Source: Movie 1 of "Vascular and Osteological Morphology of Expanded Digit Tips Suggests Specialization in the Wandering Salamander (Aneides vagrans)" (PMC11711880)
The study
The authors describe the anatomy of the square-shaped toe tips of this tree-climbing salamander, using stained histological sections of preserved toes and macro video of blood in the toes of live, wild-caught animals standing or clinging.

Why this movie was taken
It is a side (lateral) view of one toe, given in the matching figure as Digit III, the middle toe, with focus on the large blood sinus at the toe tip; the artery along the side of the toe that supplies it is also in view. The animal is alive and untreated. There is no stain or fluorescent marker: red is blood seen through translucent skin. Single panel; the sequence plays forwards, then in reverse, three times over, so reversals are an editing effect. It ends with two smaller stills from the sequence side by side on black. The caption gives playback as 1000x, which is doubtful; no clock or scale bar is visible in the supplied frames.

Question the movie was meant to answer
Does the blood visible in the artery and toe tip change over time, and does the shape of the toe change?

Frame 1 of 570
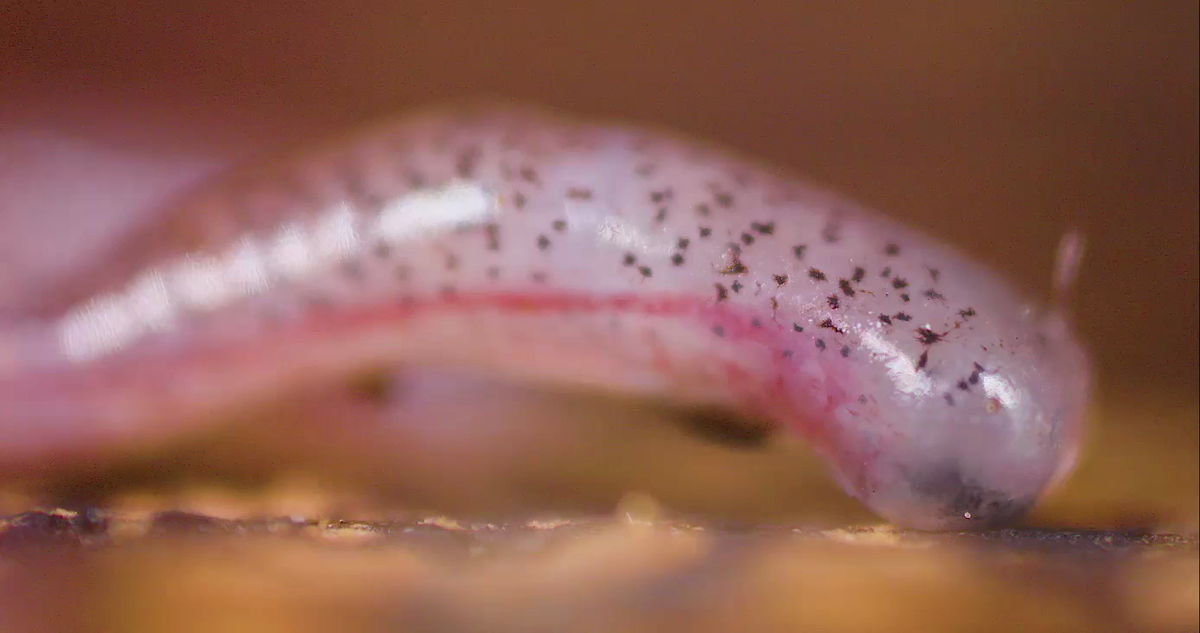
The wandering salamander grips with a toe whose soft, square tip encloses a large blood sinus, supplied by an artery along the toe's side. Haemoglobin, seen through thin, lightly pigmented skin, provides the contrast, so local colour tracks roughly how much blood lies near the surface, not its pressure or speed. Like other lungless plethodontids, this animal exchanges gas across its moist skin, so blood close to the surface is expected for respiration too. A fluid-filled sinus could also act as a hydrostatic cushion: with inflow and outflow regulated, or with load squeezing it, blood volume could alter the tip's shape or stiffness. The movie tests whether blood content changes, and whether shape changes with it.

Now the toe arches over the surface and rests on its downturned tip. The artery holds blood, a continuous streak along the flank that fades into a diffuse, patchy blush on the underside just behind the tip. The rounded end itself is pale, so the sinus looks only partly filled, at least where it can be seen. Contact pressure may be pushing blood out of the end, inflow may be low, or thicker tissue may hide it; one frame cannot separate these. Scattered melanophores, some with branched processes, give fixed landmarks for judging deformation.

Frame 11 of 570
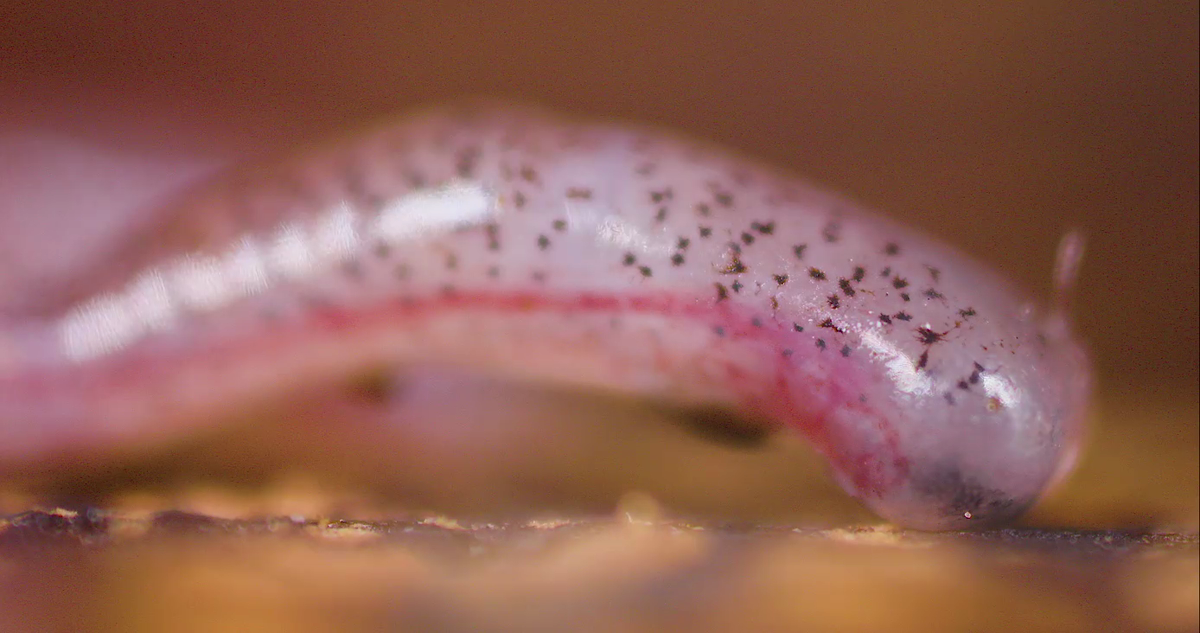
Blood is accumulating in the underside of the toe tip, so for now inflow there exceeds outflow. The patchy blush just beyond the visible end of the artery deepens progressively and spreads toward the contact area, where mottled red patches appear in tissue that was pale. The artery's streak keeps about the same width and strength, so the extra blood need not come from a visibly wider artery. A small rise in flow, relaxation of smaller inlet vessels or restricted venous drainage could each produce this; colour alone cannot tell them apart.

The melanophores keep their spacing and the toe keeps its outline and contact with the surface. An obvious change of posture or load therefore did not drive the filling, though slight muscle tension would be invisible. Filling has not yet measurably swollen the tip: the added volume is probably small or taken up by compliant tissue. The extreme end remains pale, perhaps still compressed or hidden by thicker tissue.

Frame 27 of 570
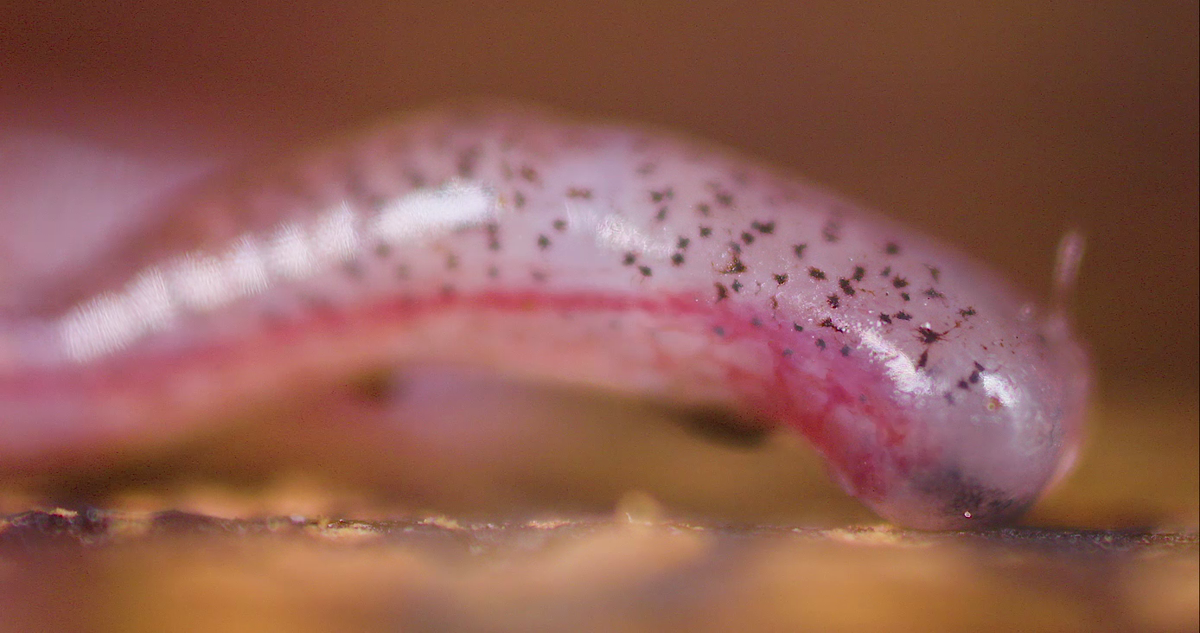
The toe tip is still gaining blood, and the artery feeding it now gains too. The blush beyond the artery's visible end merges from separate patches into a broader, more even field that reaches closer to the contact area. The underside network ends with about two-thirds of its eventual gain in colour, the artery with about a third. The artery's streak deepens without widening, so it carries a denser or deeper column of blood inside much the same apparent calibre.

Clumps of blood in the artery shift from frame to frame, on average toward the tip by about two artery widths per frame, so blood is flowing and not merely standing there. Rising supply is therefore a live explanation for the filling, although restricted drainage could add to it. Strands around pale rounded patches redden gradually; these are probably channels running around glands or connective tissue, in the skin or in the sinus wall.

The underside nearer the toe's base also reddens, so filling is not confined to the tip. The melanophores and outline show no swelling, and the extreme end is still pale.

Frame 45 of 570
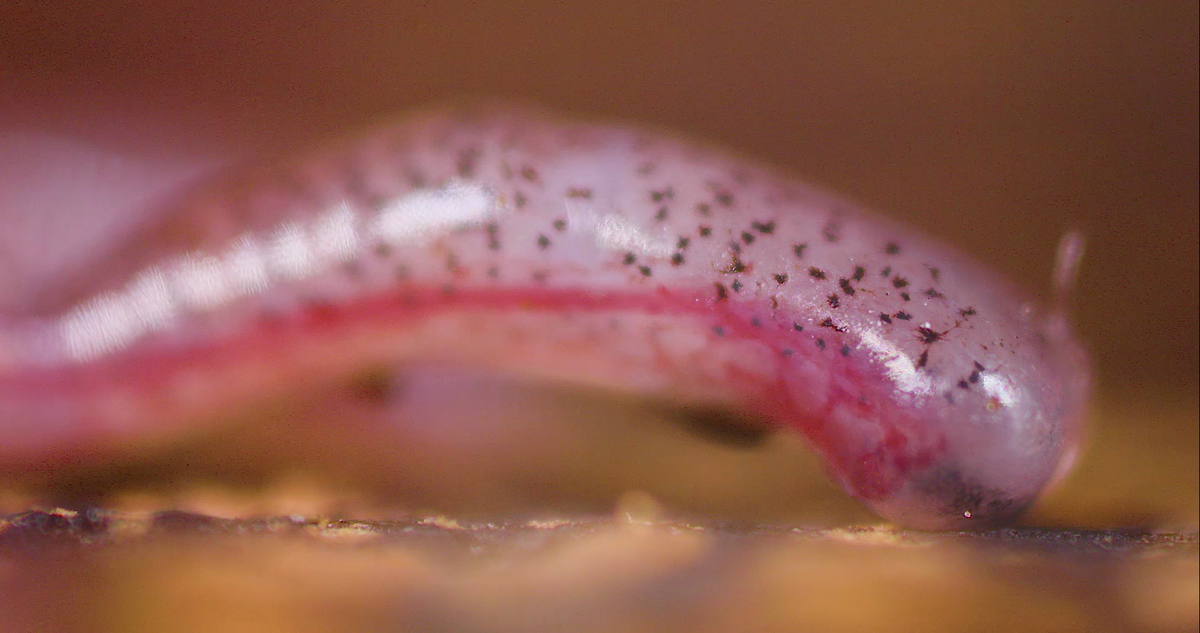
The artery now gains blood faster than at any earlier time, while the toe tip keeps filling. The streak along the flank strengthens steadily through the whole interval, from about a third to more than four-fifths of its eventual gain, and ends slightly broader, including toward the toe's base. Blood clumps in it still move on average toward the tip. A fuller, slightly wider artery that keeps flowing favours increased supply, probably through relaxation of the artery or of vessels upstream; blood backing up behind a filling bed could add to it.

The underside just beyond the artery's visible end began filling before the artery did and now gains more slowly. The denser patches just behind the dark contact area rise together with the artery, so blood is reaching farther into the tip. Fine strands also begin to show in the skin beside the artery.

The rounded end stays pale, and the melanophores and outline show no swelling from this side.

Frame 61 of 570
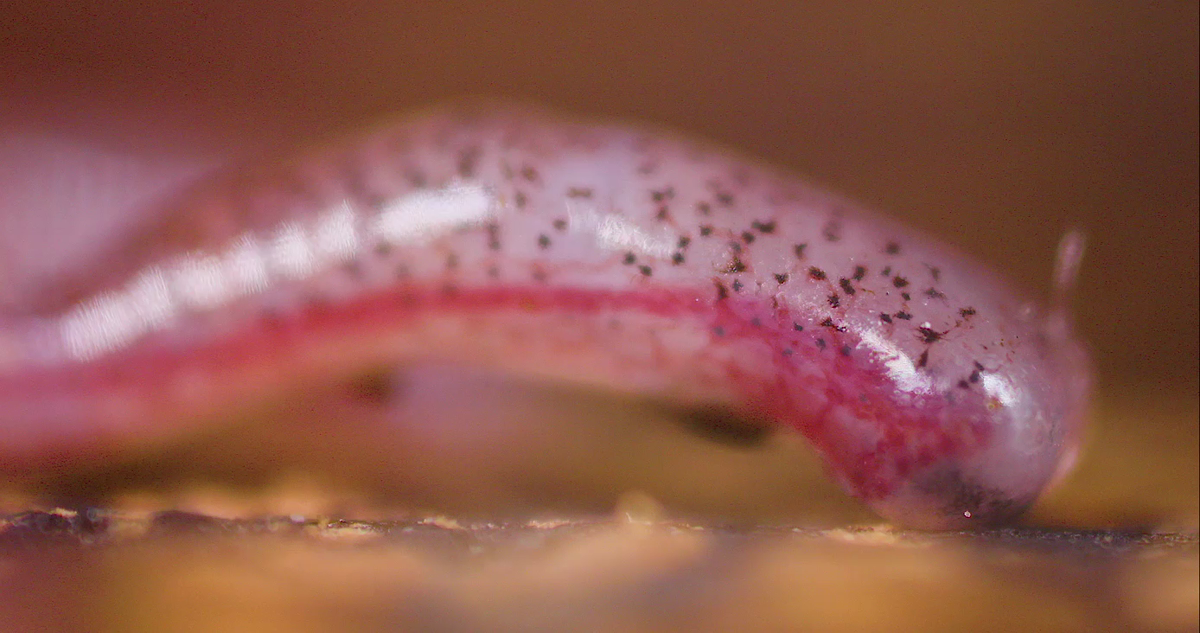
The sinus region of the toe tip is filling farther toward its end, so blood is still entering faster than it leaves. The red field advances beyond the dense patches behind the contact area into the near edge of the pale end, and it climbs the flank beneath the melanophores. That newly reddened margin was therefore at least partly short of blood, not simply hidden by thick tissue; the extreme end remains unresolved.

Along the flank the added blood looks more purple than the red underside network. It probably lies deeper, beneath scattering tissue, and may belong to the sinus itself, though less oxygenated blood could look similar. The pale rounded patches lose contrast as their surroundings fill.

The artery keeps its recent gain without a comparable further increase, consistent with sustained supply into a compliant, partly restrained outflow bed. The melanophore spacing, outline and contact are unchanged, so filling still produces no measurable swelling in side view.

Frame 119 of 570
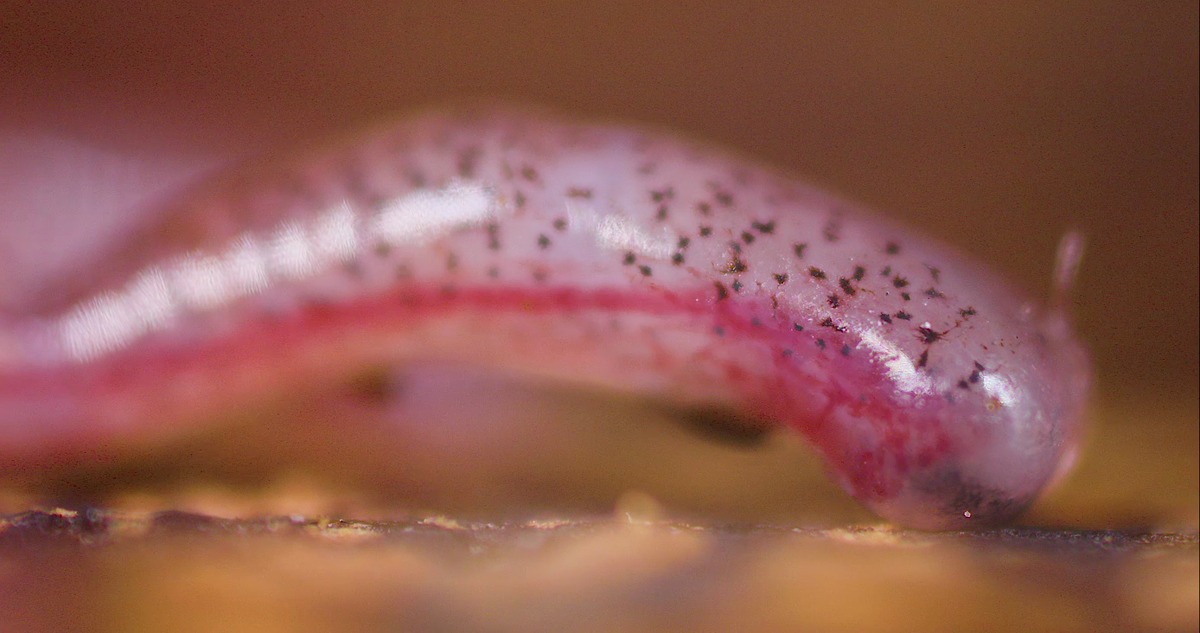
The sinus region completes its filling at the start of this interval and then holds a plateau for most of it. The artery, flank and underside network stay nearly constant, so inflow and drainage are close to balance. The last places to fill are the margin beside the pale end and the skin of the upper flank, where fine vessels join into a honeycomb around pale rounded patches. Their colour flickers from frame to frame as blood clumps pass, so this capillary net is now perfused, and the pale patches on the flank are probably the tissue inside its meshes, such as skin glands.

Toward the end the denser patches, the distal margin and the skin net pale, while the artery keeps almost all its gain. This retraces late filling in mirror order. Blood clumps in the artery also appear to move away from the tip, the wrong way for a supplying artery, so the decline is reversed playback and not independent evidence of emptying.

Melanophore spacing and outline show no swelling even on the plateau; stiffness or widening toward the camera remains untested.

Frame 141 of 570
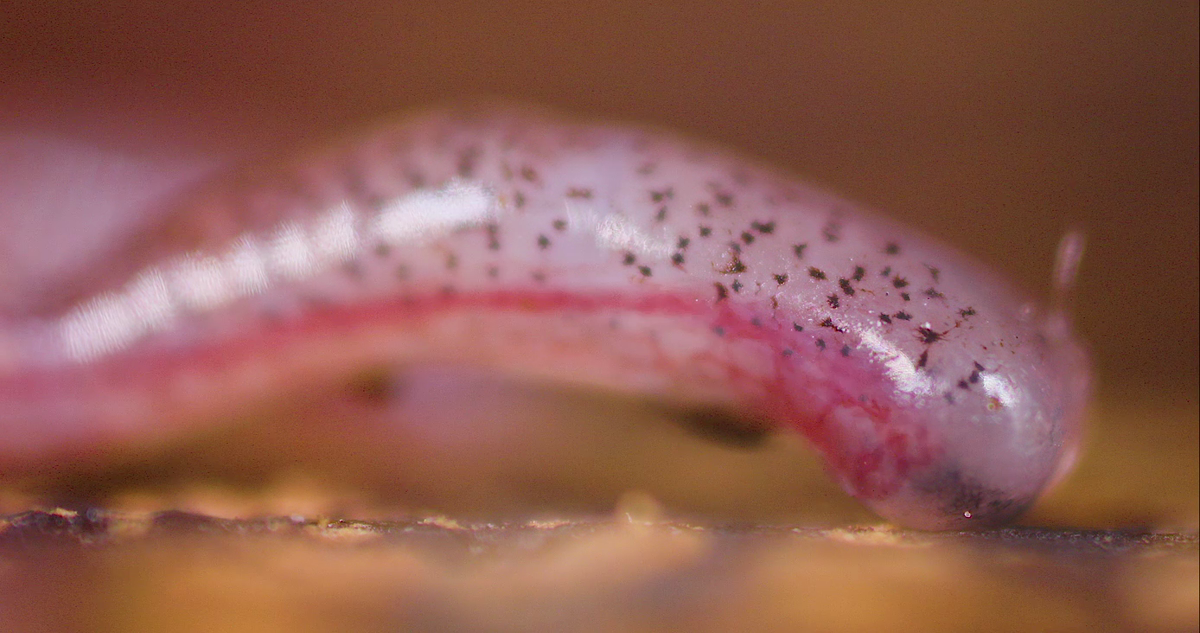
Visible blood content falls throughout the distal toe. Read forwards, the sinus region would be draining faster than the artery refills it. The artery's streak fades to a paler, slightly thinner line, the purple tint along the flank weakens, and the red margin withdraws from the pale end, leaving the underside network just behind the contact area as the best-filled part. The decline is gradual and shared by artery and tip, with no abrupt emptying that would suggest sudden compression.

These changes pass back through the earlier filling states, which strengthens the case for reversed playback. If so, the true sequence is that the underside network fills first, while the flank and distal margin gain most of their blood later, as the artery strengthens. The later-filling part is probably a deeper or more distal portion of the same bed, but its drainage route remains unseen.

Melanophore spacing, toe outline and contact stay unchanged, so even this visible loss of blood brings no measurable shrinkage in side view.

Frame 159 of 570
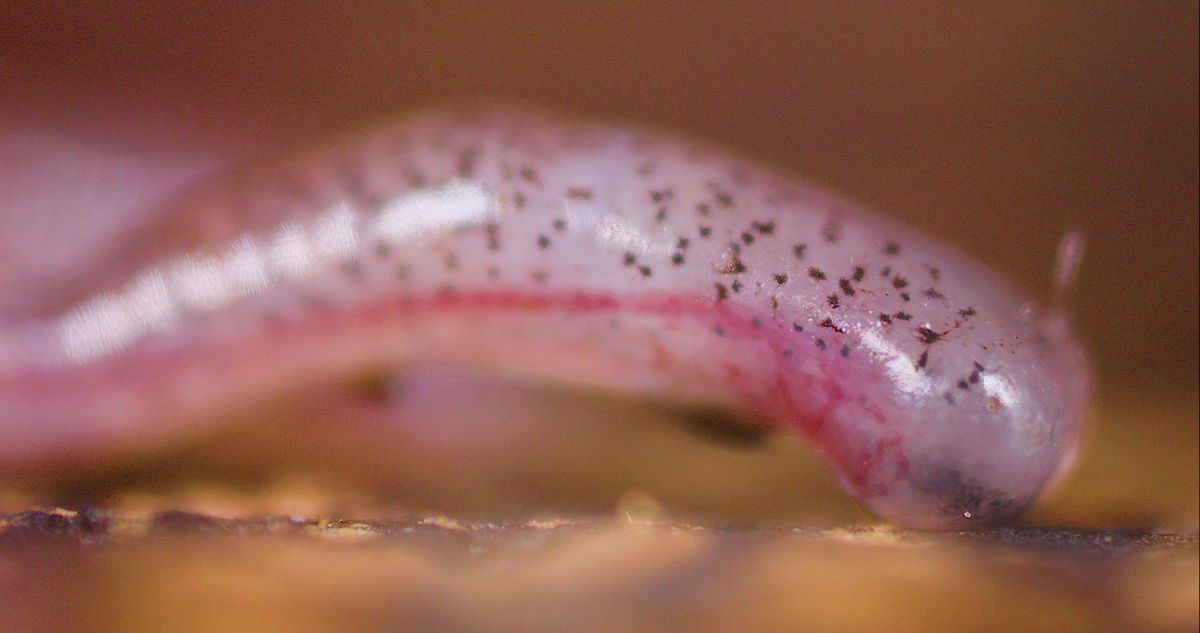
The toe tip continues towards its blood-poor state, and the underside network, which had stayed the best filled, now loses blood fastest of all. Its even blush breaks up into separate strands and small patches just behind the contact area, with pale tissue showing between them, and the purple tint along the flank weakens further. The strands that remain are probably the larger or more superficial channels.

The artery loses about another third of its gain, and the toe's base and underside also pale. Because the change reaches well beyond the contact area, a toe-wide change in blood supply or drainage explains it better than local squeezing of the tip. Blood clumps in the artery still appear to move away from the tip, so this is reversed playback. The real event is early filling along the whole toe, in which the underside behind the tip gains its blood earliest and the artery joins more slowly.

The melanophores and outline show no shrinkage, so visible shape remains independent of blood content.

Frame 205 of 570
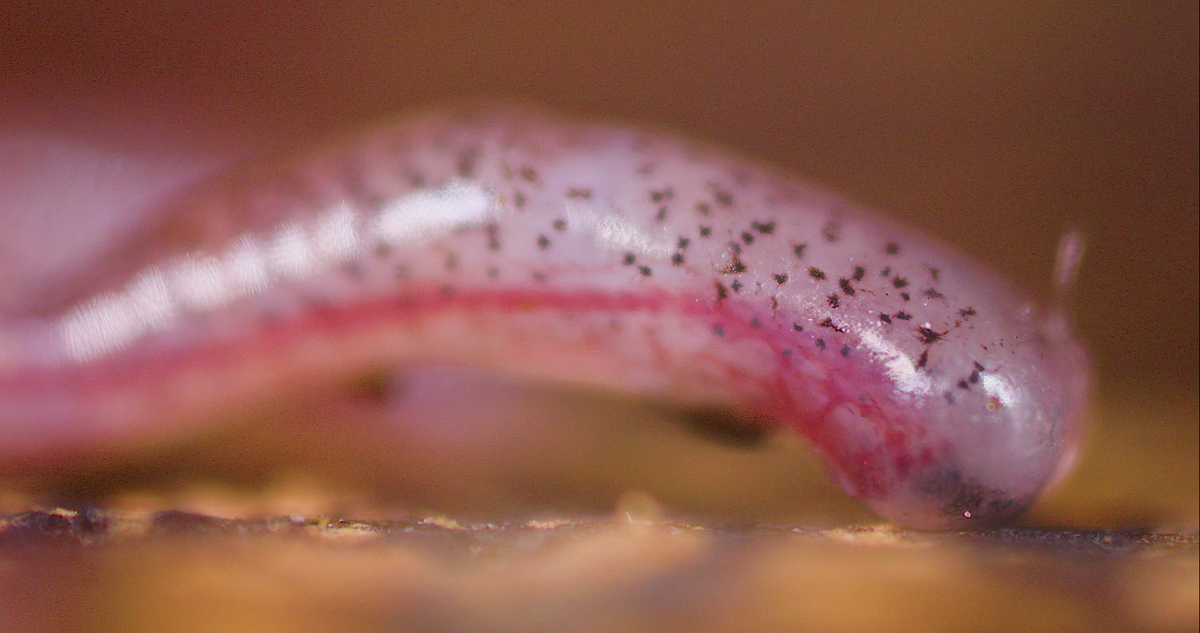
The toe tip passes its blood-poorest state early in this interval and then refills, with the artery sharing in the recovery. At the low point the patches behind the contact area nearly vanish, but the artery's streak and a diffuse blush just beyond its visible end persist, so the bed never empties completely. Blood then reappears as strands around the pale rounded patches, which merge and reach the contact area. The underside network regains about three-quarters of its full gain, while the artery and flank regain about half and the distal margin least.

This filling repeats the opening sequence frame for frame, and blood clumps in the artery again move toward the tip. Playback has turned forward; this is not a second vascular cycle. The part nearest the artery holds blood throughout, and the more distal channels show the larger swing, probably because they lie farther from the supply or are compressed by contact.

Melanophore spacing and outline show no measurable swelling in side view.

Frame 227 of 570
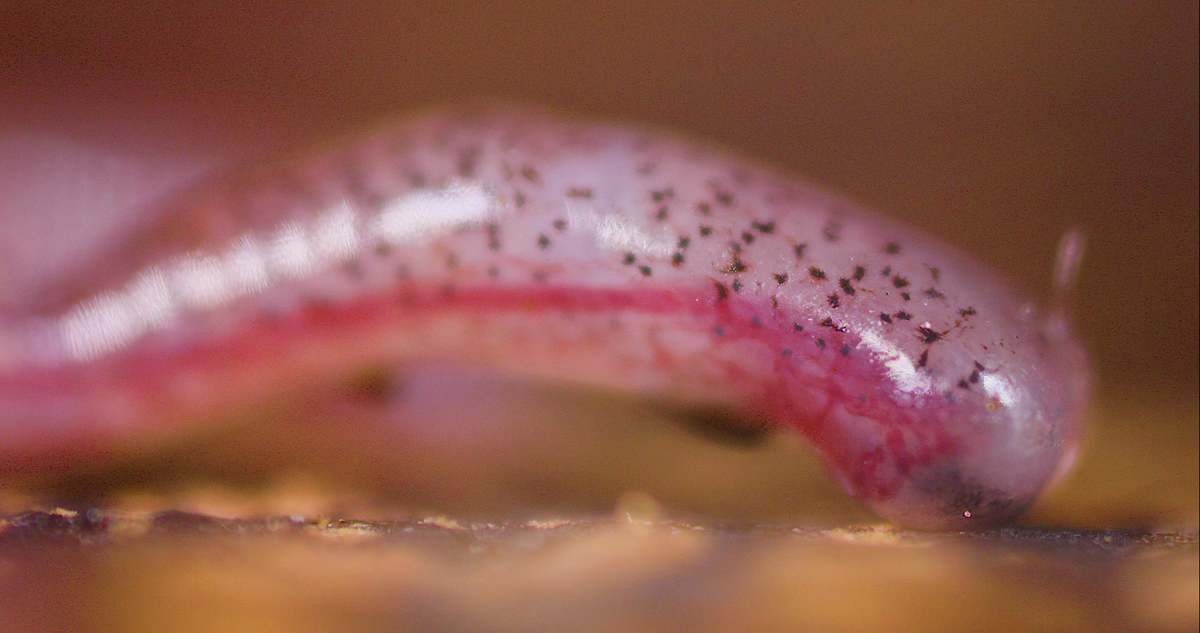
The toe's artery completes nearly all its gain, most of it in the first half of this interval, as the distal bed fills with it. The streak becomes deeper and slightly broader out to the toe's base and then levels off, while the flank beneath the melanophores, the dense patches behind the contact area and the distal margin go on gaining. The artery's formerly faded end now runs almost without a break into the purple flank. That continuity, with blood clumps moving on average toward the tip, supports the artery feeding the sinus region, although the junction itself lies too deep to resolve.

Fine strands in the skin above and beside the artery also redden and begin to join into a net. Filling therefore includes small skin vessels as well as the sinus region, as a rise in supply to the whole toe would produce; shared restriction of drainage could do the same.

This repeats the first pass and adds no second cycle. The extreme end stays pale, and the melanophores and outline again show no swelling.

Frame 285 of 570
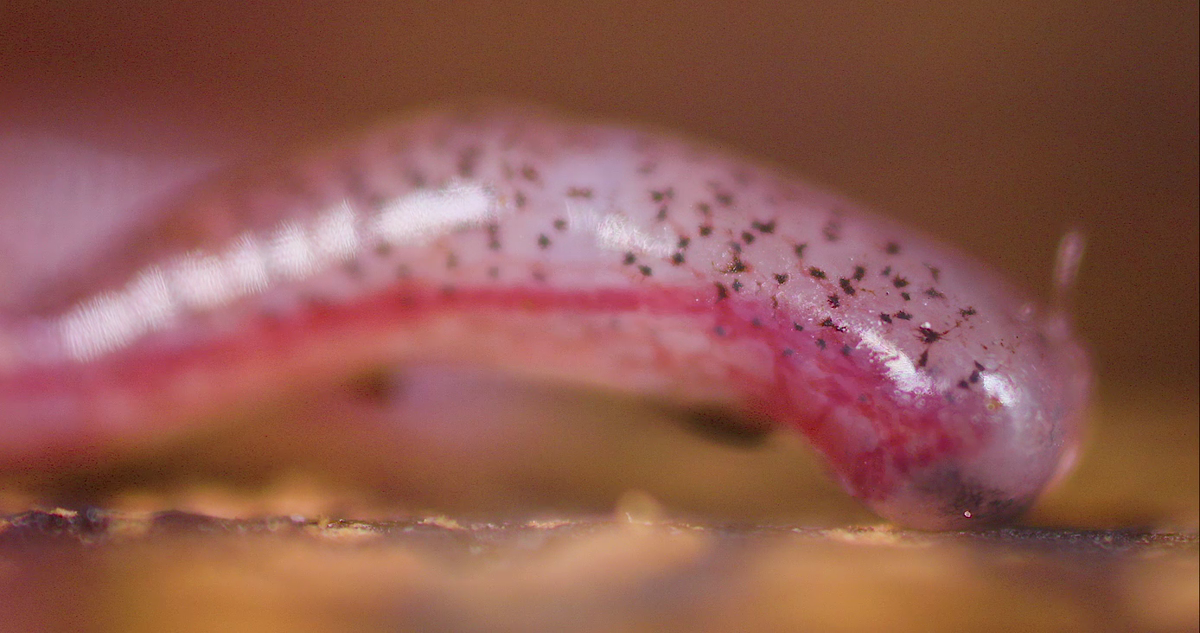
The sinus region reaches its fullest state and stays there for most of the interval, so inflow and drainage are again nearly balanced. The artery and underside network change little throughout. What changes is the periphery: redness spreads beside the pale end, and the fine vessels in the skin of the upper flank fill into a honeycomb around pale rounded patches, flickering as blood clumps pass along them. These skin capillaries and the distal margin are the last to fill, as vessels farthest from the supply or opening only at higher pressure would be.

Near the end the skin net and distal margin pale again, while the artery and underside lose only a small fraction. That mirrors the late filling, and the arterial blood appears to run backward, so it is reversed playback and not a second emptying. The movie documents filling and a plateau, but no drainage.

Melanophore spacing and outline show no measurable swelling through this second peak.

